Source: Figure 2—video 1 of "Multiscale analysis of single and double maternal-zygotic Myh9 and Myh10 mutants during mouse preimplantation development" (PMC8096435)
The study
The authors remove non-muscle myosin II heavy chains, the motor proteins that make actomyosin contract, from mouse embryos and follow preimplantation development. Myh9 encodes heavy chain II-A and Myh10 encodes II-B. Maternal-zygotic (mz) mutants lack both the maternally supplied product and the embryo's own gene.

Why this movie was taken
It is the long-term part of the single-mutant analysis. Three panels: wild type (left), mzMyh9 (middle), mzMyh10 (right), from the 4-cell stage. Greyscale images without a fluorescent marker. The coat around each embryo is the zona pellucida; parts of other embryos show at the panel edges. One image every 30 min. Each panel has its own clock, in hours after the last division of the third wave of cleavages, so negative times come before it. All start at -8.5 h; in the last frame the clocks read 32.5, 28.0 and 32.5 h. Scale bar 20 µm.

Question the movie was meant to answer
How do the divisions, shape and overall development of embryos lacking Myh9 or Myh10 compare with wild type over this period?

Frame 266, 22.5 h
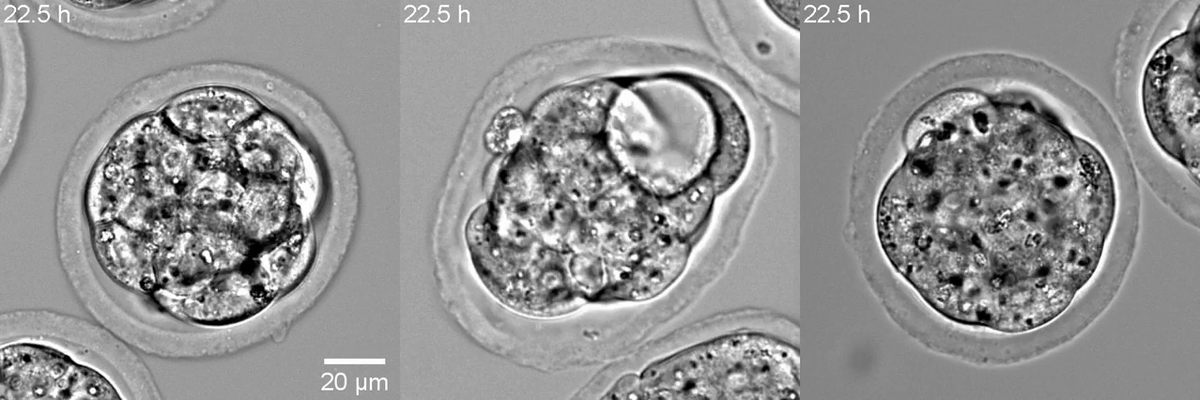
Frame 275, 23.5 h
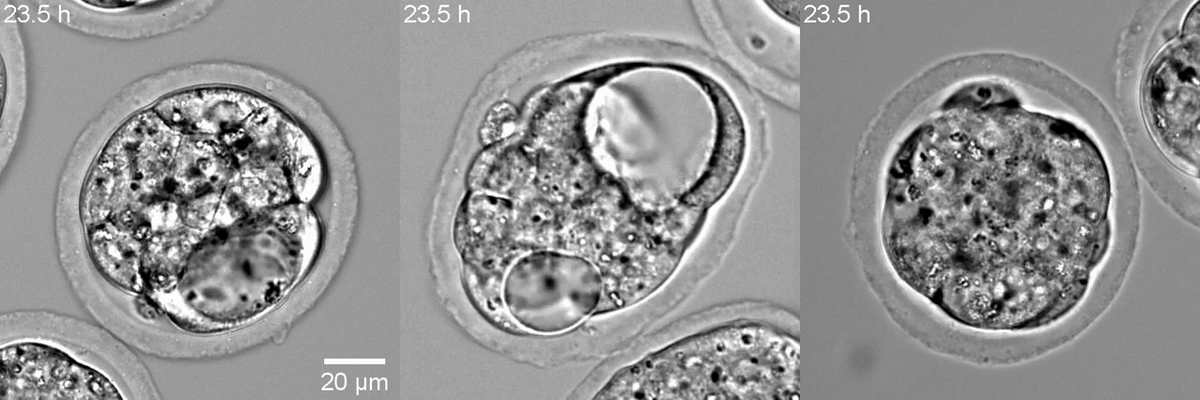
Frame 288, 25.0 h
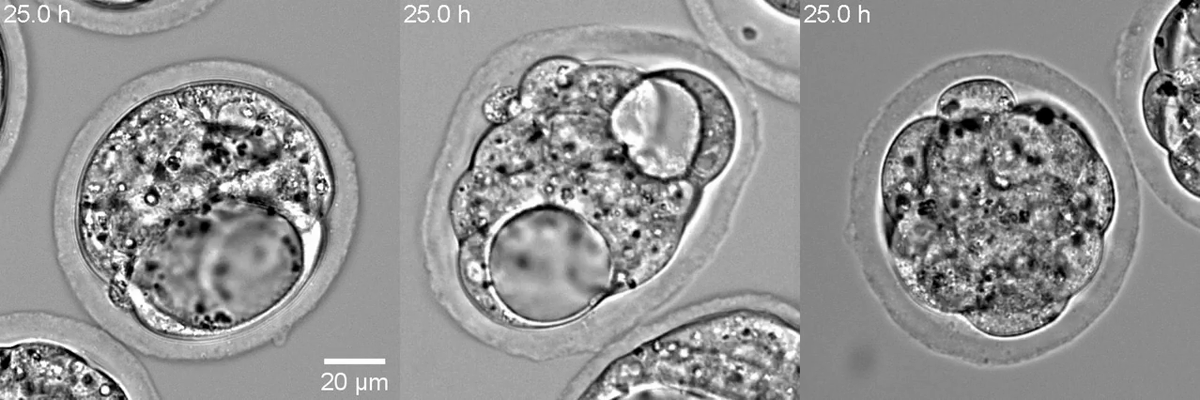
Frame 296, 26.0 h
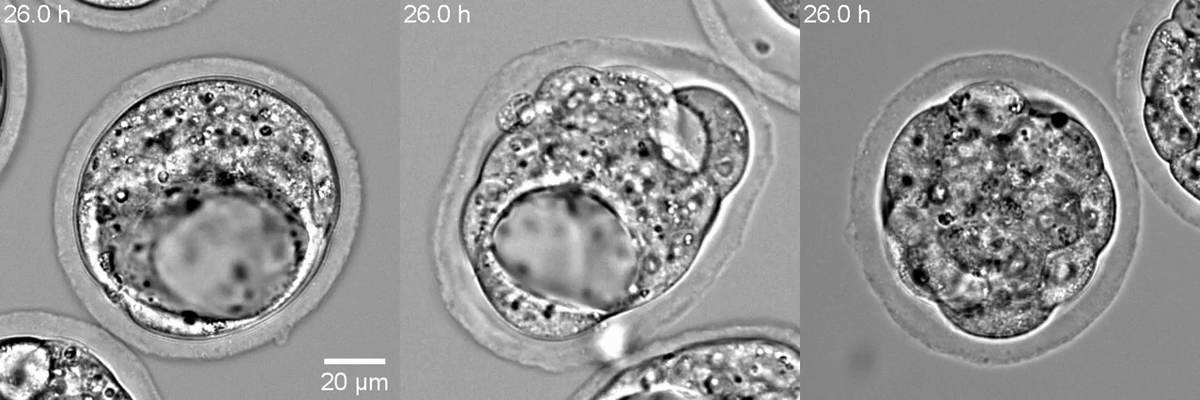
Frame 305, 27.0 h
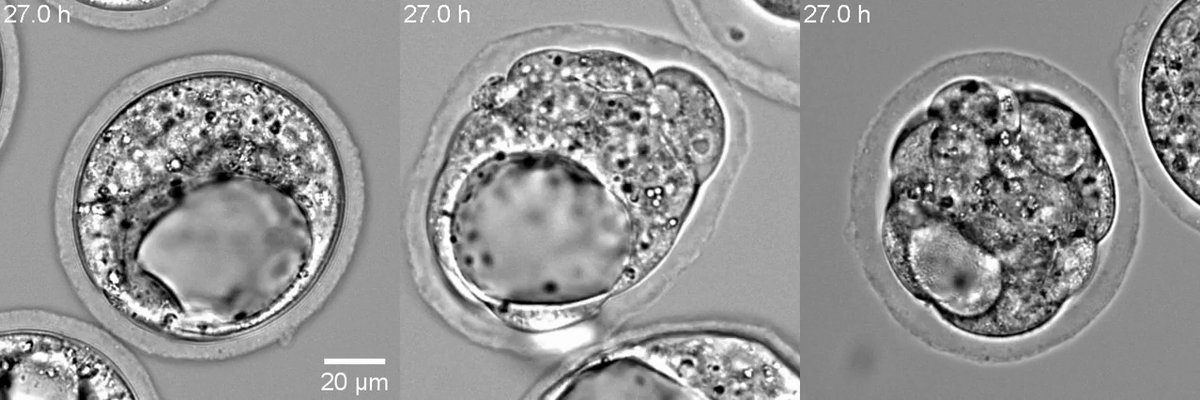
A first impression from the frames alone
The provisional blastocoel axis reverses, and a cell that walled the first cavity ends away from the blastocoel. Seen: from 21.5 to 24.0 h the cavity sits on the right, with the right-hand cell forming a curved outer wall. That wall thickens into a dome by 25.0 h. By 27.0 h this cell lies flush against the cell mass with a nucleolus-like body visible, and the only cavity is at the opposite end. Inference: one outer cell probably passed from a mural-like position to one on the inner-cell-mass side without being lost. The axis would then be set by which lumen survives rather than where fluid first collects. Whether the cell's fate or signalling also changed is unknown.

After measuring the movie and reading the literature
A mutant embryo swaps its cavity's side
In the one mouse embryo lacking Myh9 that could be followed, a large fluid cavity grew on one side and then vanished over about 2.5 h while a later cavity on the opposite side took over, so an outer cell that had walled the lost cavity ended up lying on the cell mass, away from the final cavity.

Tests that could not be run come first: 3D tracking of the wall cell, a fluid tracer, the other focal planes, and a second mzMyh9 embryo. The claim therefore rests on 1 of 1 embryo of this genotype.

In a normal mouse embryo small fluid pockets between cells resolve into one cavity, whose position defines the first axis. The reader claimed that in the mzMyh9 embryo a large cavity on one side vanished and was replaced by one on the other side, leaving an outer cell of its wall on the cell-mass side.

The pixels bear this out. The right lumen grew to 49 µm at 24.0 h, fell to 20 µm at 26.0 h and was a slit at 26.5 h; the bottom lumen appeared at 22.5 h and reached 50 µm by 27.0 h. Both share the same images for 3.5 h. They lie 158-177° apart, while the wall cell stayed within 11° and a granular body drifted 13°, so the embryo did not turn in the plane. The wall cell thins, domes and flattens in place.

One point is wrong: the right lumen was not the first. A compartment at 19.0-20.0 h is gone by 20.5-21.0 h in the plane shown, and it is the one the paper outlines as this embryo's nascent lumen. As only one of three planes is shown, it may have shifted rather than closed.

I infer that the lumens competed, but the fluid's route is undecided. The estimated total fell from 79 to 54 pL, and the winner grew at 11.7 pL/h before and 14.6 pL/h during the loss, while its area growth slowed. This does not support simple transfer over leakage. No fate change is shown: in Fig 3A the dome cell cannot be matched.

Other embryos give partial support. A double mutant lost a lumen that had reached 52 µm, on the side of its inner cell, but the winner had been larger at first and had overtaken before the loss; the paper's outlined lumen there survived. One of two half-cell-number embryos lost a second lumen as a separate cavity, but its first lumen persisted. Wild-type, control, 3/4 and mzMyh10 embryos showed one dominant cavity (sheets). Low cell number is thus as plausible a cause as weak contractility; neither is tested.

Coalescence of pockets is known in wild type, and theory lets two-lumen coarsening reverse. What is left as new is the size, lateness and side change in one embryo, which the source passages I read do not describe.

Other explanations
1. Whole-embryo rotation: about 3%. Both lumens coexist and landmarks keep their bearings; a roll out of plane is not measured.

2. Focal-plane change with the right lumen still present out of plane: about 7%. Methods give three planes 10 µm apart; the movie shows one. Against: progressive shrinkage, the wall cell rounds as the lumen shrinks, and the slit and closed contact are in focus at 26.5-27.0 h. This rival is stronger for the 19-20 h compartment, seen in only 2-3 images, which could also have shifted toward the right-hand site.

3. The two lumens fused: about 10%. Against: tissue separates them throughout and the right one shrinks to a slit in place. Narrow channels would not be seen.

4. A different cell ends as the dome: about 10-15%. No division of it is seen from 22 to 28 h, but images are 30 min apart.

5. A leak through the thin stretched wall: compatible with the main explanation, about 40-50% as the mechanism of loss.

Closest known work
PMC6912163 (Ryan et al. 2019, opened), nearest. Same: several fluid pockets in the wild-type mouse embryo resolve into one cavity that sets the embryonic-abembryonic axis. Differs: early microlumens coalescing over 2-3 h; the passages read show no ~49 µm cavity collapsing and the cavity changing sides.

PMC8445475 (hydro-osmotic coarsening theory, 2021, opened). Same: lumens exchange fluid until one remains; uneven pumping can bias the final site and reverse coarsening between two lumens. Differs: theory of micrometre lumens.

PMC8096435 (source paper, opened): shows the embryo, does not describe the switch.

Left as new: one mzMyh9 embryo in which this happens late, with lumens tens of µm wide, and with the former wall cell left on the cell-mass side.

Not opened: Dumortier et al. 2019 and Motosugi et al. 2005 (cited there for the multi-pocket stage); PMC6993169 and PMC10546075 (human blastocyst collapse, listing only).

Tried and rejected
Whole-embryo rotation (rejected by bearings). Repeated or spliced frames (hold pattern and 28 h freeze accounted for). Neighbour-zona registration (unreliable at 292-300). Fluid balance and winner growth rate to separate transfer from leakage: inconclusive, and the volume total went against simple transfer. Double mutant as a clean second reversal: rejected after measuring it. Matching the dome cell to a stained cell in Fig 3A: not secure. Right lumen as the first cavity: rejected.

